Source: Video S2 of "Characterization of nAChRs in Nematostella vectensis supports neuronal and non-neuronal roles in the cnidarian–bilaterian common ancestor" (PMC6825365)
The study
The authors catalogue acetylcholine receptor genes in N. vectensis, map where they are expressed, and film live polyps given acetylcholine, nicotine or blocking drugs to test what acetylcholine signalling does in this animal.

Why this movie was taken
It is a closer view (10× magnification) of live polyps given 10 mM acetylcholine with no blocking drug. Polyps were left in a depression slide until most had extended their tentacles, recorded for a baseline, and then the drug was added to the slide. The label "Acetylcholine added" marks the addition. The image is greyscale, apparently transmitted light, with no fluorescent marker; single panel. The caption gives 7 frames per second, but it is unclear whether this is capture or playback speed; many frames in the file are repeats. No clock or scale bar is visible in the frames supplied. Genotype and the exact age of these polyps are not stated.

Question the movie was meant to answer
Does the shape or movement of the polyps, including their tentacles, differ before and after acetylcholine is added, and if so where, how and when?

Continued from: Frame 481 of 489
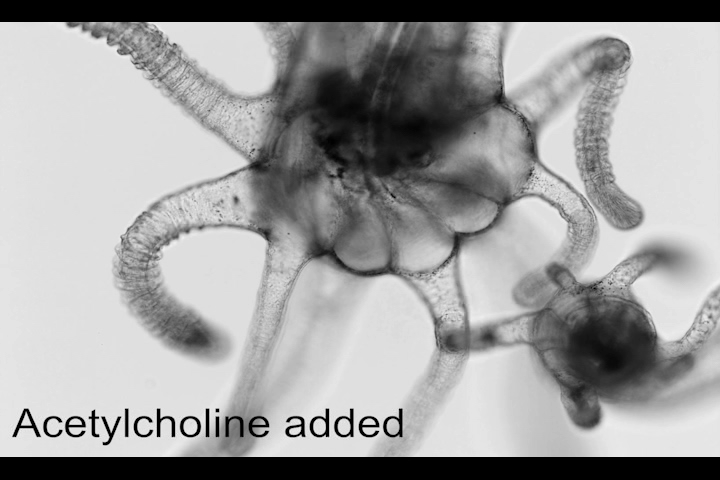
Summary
A *Nematostella* tentacle is a hollow tube continuous with the gut cavity. Its longitudinal muscle lies in the ectoderm and is opposed by ring muscle in the inner layer (PMC4088927); shortening it bunches the wall and probably drives fluid back into the gut. At baseline both polyps hold out long, translucent tentacles, and a few bend. The addition label appears at frame 111, and by frame 121 one tentacle of the large polyp is pleated. By frame 151 most of its visible tentacles are shorter, denser and wrinkled; one whose whole length is visible drops to little more than a third. Another contracts near frame 161, and the last collapses at frame 241, losing about 70%. The smaller polyp's tentacles contract separately, near frames 251, 341 and 421.

Recovery is just as staggered. The far-side tentacle that collapsed by frame 151 re-extends from about frame 181, before the late responder has even contracted. From about frame 261 to 421 the large polyp's other traceable tentacles roughly double in length, their bases clearing while outer parts stay pleated and bent. The smaller polyp's tentacles also re-extend. The visible gut chambers stay inflated. True speed is unknown, and the file holds only 49 different images, unevenly spaced, so speeds of contraction cannot be read from it.

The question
Largely answered for the tentacles. Shape and movement do differ after addition: compare the smooth tentacles of frame 1 with the dense, shortened ones of frames 171 and 241. The change is mainly in the tentacles, starts soon after the label, spreads unevenly and largely reverses by frames 391–481. The heads show no strong contraction, but the large polyp's body is cropped and the smaller one is nearly end-on, so body shortening cannot be excluded. The near-simultaneous change by frame 151 exceeds baseline bending; later single contractions are less certain. This movie has no control, but the study's low-magnification movies help. With growth medium alone most polyps keep their tentacles out, although one marked animal contracts. With acetylcholine, thin tentacle area in the field falls by about a third and then returns to its starting level. After mecamylamine, a nicotinic blocker, no comparable sharp fall follows acetylcholine. Together these support a transient acetylcholine effect, probably through nicotinic receptors, without showing which receptor or whether it sits on muscle or nerve.

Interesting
1. Tentacles of one polyp contract and recover at different times: one was already re-extending near frame 201 while its neighbour contracted, and another collapsed only at frame 241. Local drug access or separately excitable tentacles could explain this. The asynchrony is clear, its cause is not. Test with dye-tracked perfusion, calcium imaging and isolated tentacles.

2. In the large polyp, bases turn pale and smooth while outer parts remain pleated (frames 361 and 481), with no washout indicated. Relaxation may begin at the base, or gut fluid may refill it first; receptor desensitization or acetylcholine breakdown could drive recovery. Moderately sure, since focus and tilt vary. Test by tracking wall strain along tentacles in three dimensions, then comparing washout with continued drug and with an acetylcholinesterase inhibitor.

3. Tentacles contract while gut chambers stay inflated. Ectodermal tentacle muscle may be more sensitive than gut-lining body muscle, or the drug may reach it sooner. Fairly sure of the contrast in the visible head, unsure of the mechanism. Test by filming whole polyps, applying drug to isolated tentacle and body pieces, and knocking down receptors expressed in each muscle.

